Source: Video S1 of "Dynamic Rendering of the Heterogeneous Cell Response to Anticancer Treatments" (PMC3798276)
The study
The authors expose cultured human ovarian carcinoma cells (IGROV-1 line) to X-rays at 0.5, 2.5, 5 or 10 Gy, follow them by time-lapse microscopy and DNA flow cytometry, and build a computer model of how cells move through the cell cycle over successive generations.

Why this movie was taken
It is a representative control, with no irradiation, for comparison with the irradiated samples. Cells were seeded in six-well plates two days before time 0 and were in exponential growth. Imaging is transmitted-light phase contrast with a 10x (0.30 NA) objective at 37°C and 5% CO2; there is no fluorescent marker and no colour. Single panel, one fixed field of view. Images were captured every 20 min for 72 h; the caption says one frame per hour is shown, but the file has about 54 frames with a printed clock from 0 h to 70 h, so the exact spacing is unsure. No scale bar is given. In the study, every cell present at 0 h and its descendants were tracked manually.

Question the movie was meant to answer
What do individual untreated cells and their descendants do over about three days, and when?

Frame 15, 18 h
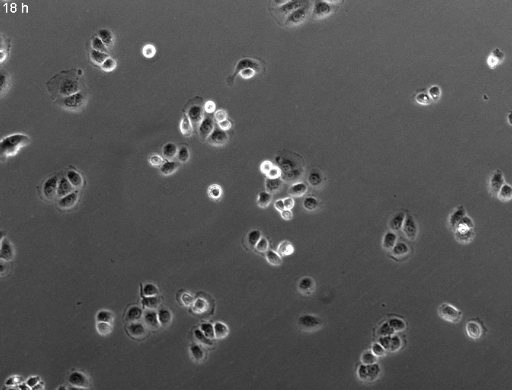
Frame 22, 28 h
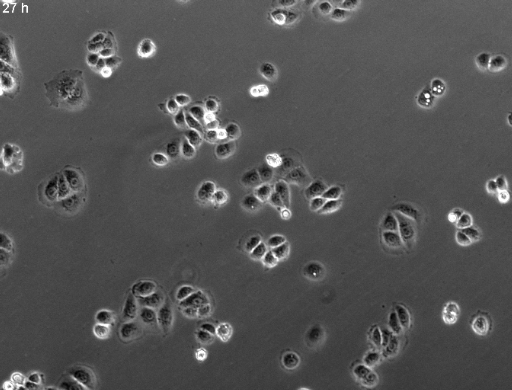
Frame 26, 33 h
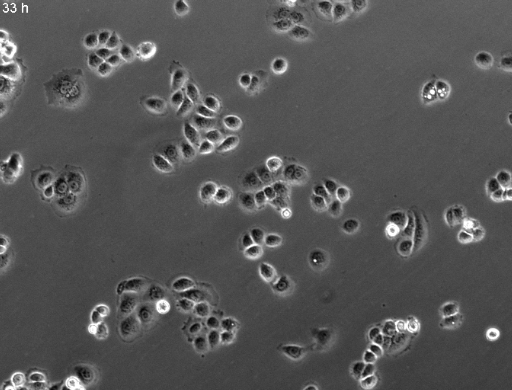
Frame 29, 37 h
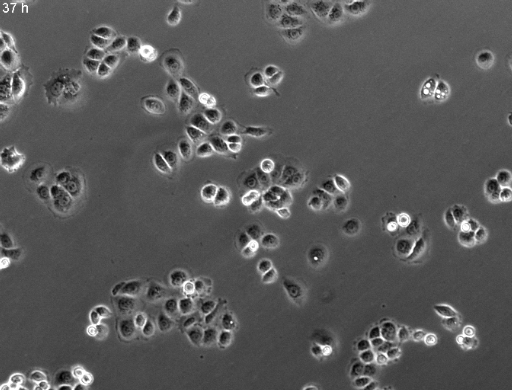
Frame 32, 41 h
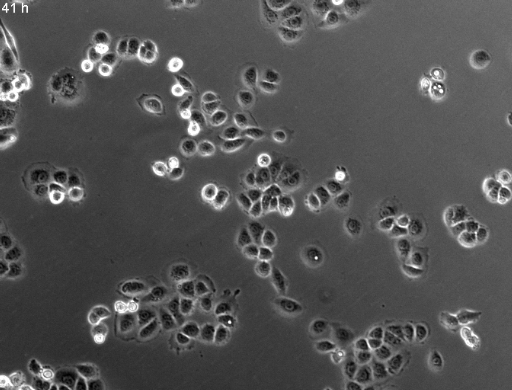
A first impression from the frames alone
A round cell held for about 50 h may have been engulfed by a flat neighbour (entosis-like cell-in-cell). Frames show that the sphere, first seen in a bright doublet at 18 h, neither divides, spreads nor fragments. At first it stands beside the flat cell with a crisp halo. From about 58 h it loses the halo, turns mottled and ends up near the middle of a very broad flat region, with nuclear outlines arranged in an arc around it. My notes read this as flattening or slow breakdown, but its footprint stays small and round, which fits neither well. Cytoplasm of a host closing over it would remove the halo while keeping the outline. It is established that epithelial cancer cells can engulf live, rounded neighbours, including after mitotic rounding, and that an internalised cell can block the host's cleavage. That could link the sphere to the repeated unclear divisions beside it. Internalisation itself is an inference; phase contrast cannot separate inside from on top.

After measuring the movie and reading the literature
Round cell dulls among flat neighbours, engulfment unproven
In an untreated cancer-cell culture, one rounded cell that sat bright on a colony for more than a day lost its glow on one side within about four hours and stayed as a small grainy disc among flat cells; whether a neighbour swallowed it, or it died or settled between them, cannot be told from this movie.

Whether this cell is inside, on top of or between its neighbours cannot be tested in single-plane phase contrast. Two controls that I ran last also weakened my own reading.

The first reader noticed a rounded cell on the central colony of the untreated IGROV-1 movie that stayed round, dulled around 58 h among broad flat cells, and might have been swallowed. The body and its dulling are real; the account needs correcting. It is one body in one movie.

From frame 25 to 54 a round body of roughly steady size can be followed. Before that, a smaller solid ball resembling a mitotic cell occupies the place in frames 16-21, deforms, and merges at frame 24 with a bright dividing chain. They may be one cell that left mitosis undivided, but about 38 h is firm and 50 h is not. By frame 37 the body lies amid flat cytoplasm with a complete halo, and its interior is speckled before the halo changes.

The dulling occurs over frames 43-46. A lamp jump happens at frame 44, yet bright cells elsewhere are unaffected. The halo collapses only on the upper side, from roughly 0.7 to 0.2 of the available brightness, while the lower side stays near 0.6, in 9 of 9 later frames. This suggests a partly covered or wedged body. However, 41% of 1,339 other bright-spot detections are as lopsided, and the 3-4 cell borders that seem to meet the disc are near chance: 262 of 482 random nearby points have three or more. I therefore keep wedging, probably of a failing cell, only as the leading option at 45%, with internalisation at 25%.

A mottled halo-free round body in the 5 Gy movie (one object) makes death plausible, though rupture alone should dim every side. Reattachment, as one other long-lived round cell here achieves, should enlarge the footprint.

One part of the suggestion fails. Four neighbour roundings and the two-nucleus cell at frame 26 came before the halo loss, while the body still had its halo; uptake at 56-60 h cannot have caused them.

The paper tallies sibling re-fusion and death, lumps death types and contains no engulfment terms. Entosis in adherent carcinoma cells is known, and in ovarian cells out of attachment. The original 20-min frames at 55-61 h, and in new cultures an outside dye with z-stacks, would decide.

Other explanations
1. Internalisation by one flat neighbour (entosis-like, or uptake of a dead cell): about 25%. For: halo reduction with outline kept; arc of nuclei; neighbour mitosis just before; a lopsided vacuole could make the crescent. Against: no rim seen closing; crescent on one side only; no single crescent-shaped host nucleus. The junction argument against it failed its control.
2. Death with membrane rupture on top, no burial: about 17%. For: halo loss with round footprint and granular interior; a comparable phase-dark mottled sphere in the 5 Gy movie (1 object). Against: lysis should dim all sides; here the lower side stays near 0.6 of cap, unless that brightness belongs to a neighbouring border.
3. Live re-attachment: about 10%. For: 1 other long-lived round cell in this movie shows internal partitions, then joins a colony by f40-42. Against: that one enlarged and flattened; this one did not.
4. Illumination or focus artefact: about 3%. A lamp change coincides at f44, but bright cells elsewhere keep their halos.

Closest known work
Nearest: PMC7563411 (opened, passages; entosis review): spontaneous entosis in adherent BxPC3, about 3%; criteria are a cell within a cell, a stretched host with crescent nucleus, and a vacuole; host aneuploidy through failed cytokinesis. Same: adherent untreated carcinoma culture. Differs: stained proof there; none of the three criteria is established here.
PMC5505699 (opened, passages; Durgan 2017): mitotic cells enter adherent neighbours, mainly after Cdc42 depletion, confocal proof.
PMC10091871 (opened, passages): entosis in patient ovarian cancer cells and OVCAR8, non-adherent.
PMC6994697 (opened, passages): label-free features of lytic death (swelling, rupture, low density).
PMC9816111 (abstract only): entosis-like structures with disturbed mitosis.
PMC3798276 (opened, passages): the source.
No IGROV-1 cell-in-cell report found (openly licensed titles and abstracts only). What is left as new is at most one unproven instance in this line.

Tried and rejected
Local-maximum tracking jumped to the ring and neighbours; replaced by hand-seeded centres with edge fitting. Lamp change as cause: rejected by bright cells elsewhere. Junctional position as evidence against engulfment: withdrawn after the random-point control (262 of 482 with 3 or more spokes). Halo asymmetry as diagnostic: weakened, 41% of 1,339 detections are as asymmetric. Link to failed divisions: 4 neighbour roundings (f24, f33-34, f37, f43) and the two-nucleus cell at f26 precede the halo loss, when the body still had an all-round halo, so internalisation at 56-60 h cannot explain them; odd divisions after that were not counted. The 5 Gy mottled sphere as an exact match: rejected, its conversion was not tracked and it lacks the crescent.

